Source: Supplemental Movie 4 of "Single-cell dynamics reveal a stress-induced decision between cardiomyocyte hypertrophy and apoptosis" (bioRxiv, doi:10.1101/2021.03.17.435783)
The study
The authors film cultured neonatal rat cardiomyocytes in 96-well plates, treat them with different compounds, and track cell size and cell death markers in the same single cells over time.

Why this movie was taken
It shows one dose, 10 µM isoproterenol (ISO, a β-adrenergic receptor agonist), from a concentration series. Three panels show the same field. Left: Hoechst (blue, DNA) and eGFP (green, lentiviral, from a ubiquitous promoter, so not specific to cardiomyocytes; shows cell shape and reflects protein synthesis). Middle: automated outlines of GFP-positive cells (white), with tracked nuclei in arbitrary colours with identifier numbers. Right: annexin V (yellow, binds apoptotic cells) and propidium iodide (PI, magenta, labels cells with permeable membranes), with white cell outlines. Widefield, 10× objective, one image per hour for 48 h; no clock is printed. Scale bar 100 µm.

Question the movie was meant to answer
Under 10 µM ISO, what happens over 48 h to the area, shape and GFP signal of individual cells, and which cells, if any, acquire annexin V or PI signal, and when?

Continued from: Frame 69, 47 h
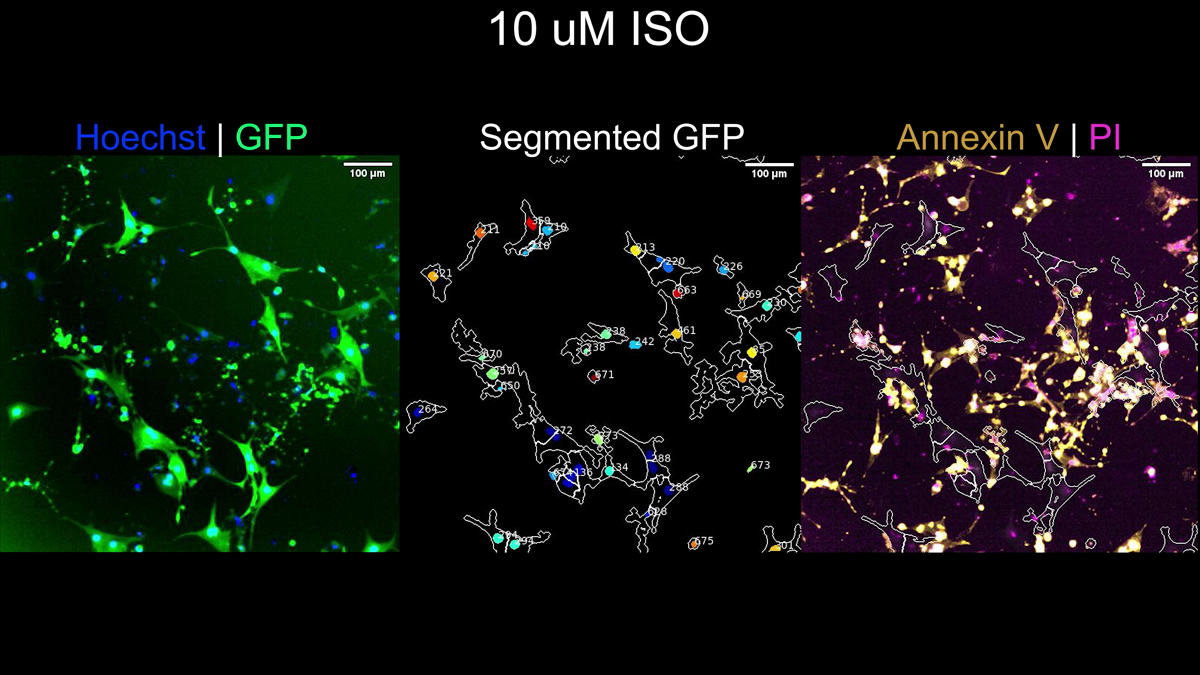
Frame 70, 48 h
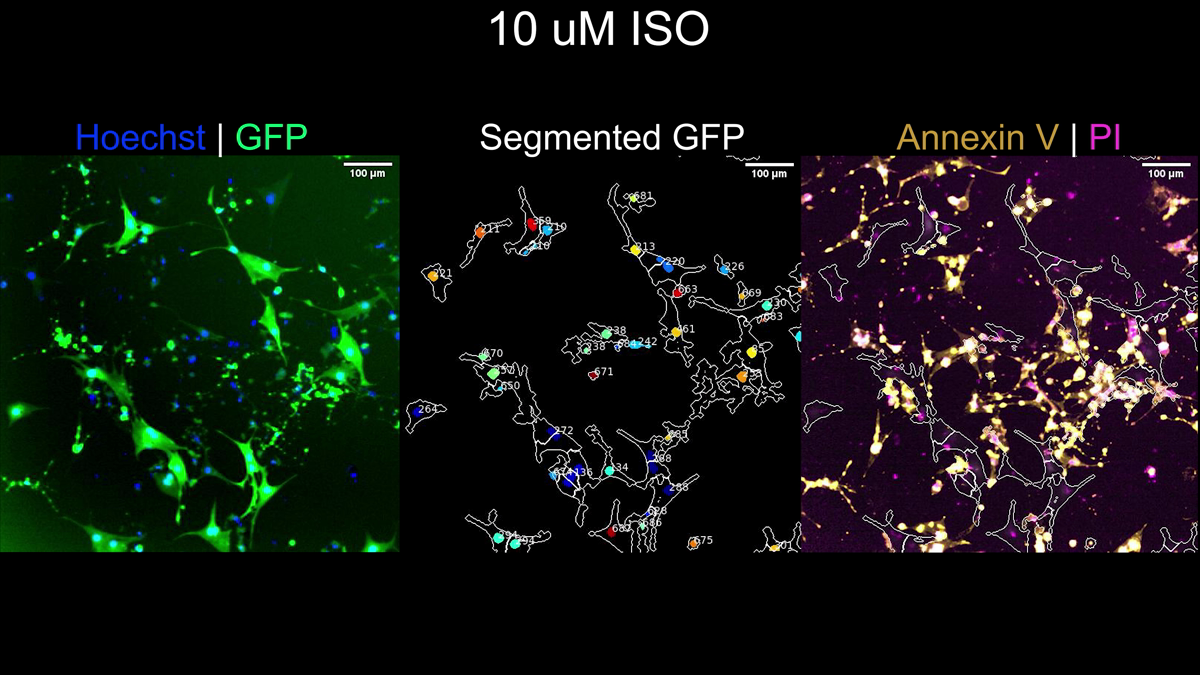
The culture ends with a split outcome: many cells are apoptotic remains, while a minority stay spread, intact and more GFP-rich than at the start. The last hour adds little. Cell 273 loses its outline and number while annexin V-positive pieces remain at its site, and a faint cell beneath 288, whose nucleus was distorted at 47 h, now shows annexin V. Cells 213, 264, 272, 288, 359 and 85 keep their bodies without strong annexin V across them. Relative to 1 h, GFP is about 2.2 times higher in 272 and at least 3 times higher in 264, whose outlines are about 1.5 and 2.5 times larger; 213/220 gains about 1.4 times without widening, and faint cell 221 gains almost none. The responses are therefore mixed from cell to cell.

Number 687 is the bottom-edge cell tracked earlier as 158, now nearly three times as GFP-bright, while 681 and 685 enclose fragments. The outline at 257 still follows an intact arched cell, but on the right live cells and dead fragments share merged outlines, so areas there no longer report cell size.

Over 48 h, deaths were few and scattered before about 22 h and then accelerated, often with fragmentation before clear annexin V. In the paper's vehicle (DMSO) movie, cells also die and survivors also brighten, but annexin V spreads much less and without this late rise. That favours an ISO effect on death, though one field per condition cannot prove it.

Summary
Neonatal rat heart cells balance spreading, protein synthesis and survival. β-adrenergic stimulation can promote growth through cAMP and calcium signalling, but strong, sustained stimulation can also promote apoptosis. This field shows both courses in different cells. From the first hours some cells brighten, widen or push out long processes: 272 and 264 enlarge, and 241 extends a process by more than 80 µm by 25 h. These gains accumulate to about 28 h and then mostly level off.

Death starts sparsely. Cell 256 fragmented and gained annexin V between 7 and 9 h, with PI by about 11 h; a left-edge cell rounded at 11 h and was strongly annexin V-positive by 16 h; the upper cell of 295 broke up at 19 h; one cell in a crowded group exposed phosphatidylserine at 21–22 h. From about 23 h deaths accelerated without synchrony and by 33–40 h also lay outside the clusters. Even 241, a bright cell that had been extending its process, broke up at 43 h. At 48 h annexin V-positive remains were widespread, while a minority, including 213, 264, 272, 288, 359 and 85, kept their bodies with raised GFP.

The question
The response is mixed. Between 1 and 48 h, GFP rises about 2.2 times in 272, at least 3 times in 264, 2.8 times in the bottom-edge cell (158, later 687), and 1.4 times in 213/220; outlines grow about 1.5 times in 272 and 2.5 times in 264, but not in 213/220, and 221 gains almost no GFP. Display saturation makes some GFP gains minimum values, and faint cells may look larger as they become detectable. Dying cells lose extended form, bead and break up. Clear annexin V gains are: 256 at 9 h; the left-edge cell by 16 h; 295 at 19 h; the cell near 259 at 21–22 h; the cell beside 134 at 23 h; 206 at 25 h; 243 at 29 h; 223 at 31 h; 285 at 33 h; 56 by 34 h; 275 at 36 h; 219 at 39 h; and 241 by 45 h. PI usually follows or joins within about two hours. The frames at 9, 29, 40 and 48 h show the progression.

In the paper's DMSO movie, annexin V-positive area rises modestly (about 1.7 to 2.9% of the field), against about 0.5 to 5.4% here, mostly after 20 h, and about 1.1 to over 8% at 100 µM ISO. This supports a dose-related increase in death. Survivors brighten in DMSO too, where strongly GFP-positive area nearly doubles, so GFP gain alone cannot be credited to ISO. Each movie is one field, and merged outlines and changing numbers limit single-cell areas.

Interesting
1. GFP-filled cytoplasm beads one to two hours before annexin V becomes clear in 206, 285, 275, 273 and 241, but both appear within the same interval in 256, 295, 223 and the cell beside 134. Blebbing may precede phosphatidylserine exposure, with the gap sometimes too short for hourly images, or annexin V may be slower to reach detection. I am fairly confident of the order in the first set, less of the mechanism. ROCK1 cleavage is required for blebbing in other cells (PMC8087448). Imaging every few minutes with a caspase-3 reporter, with and without ROCK or caspase inhibitors, would test it.

2. Much death gathers in crowded groups right of centre, yet isolated cells die too. Dying neighbours could spread stress, or groups could simply contain more cells. Confidence in local spread is low. Comparing death times with density-matched random expectations, and plating at several densities, would separate these.

3. Cells in one well follow opposite courses: 272 and 264 grow and survive, while 241 extends a process for a day and then dies, so outgrowth does not guarantee survival. The difference could lie in β-adrenergic signalling strength, or in cell type, since the promoter is not cardiomyocyte-specific. The mixture is clear; its cause is a guess. Staining the same field for troponin T and vimentin, and repeating with propranolol and vehicle, would test both.

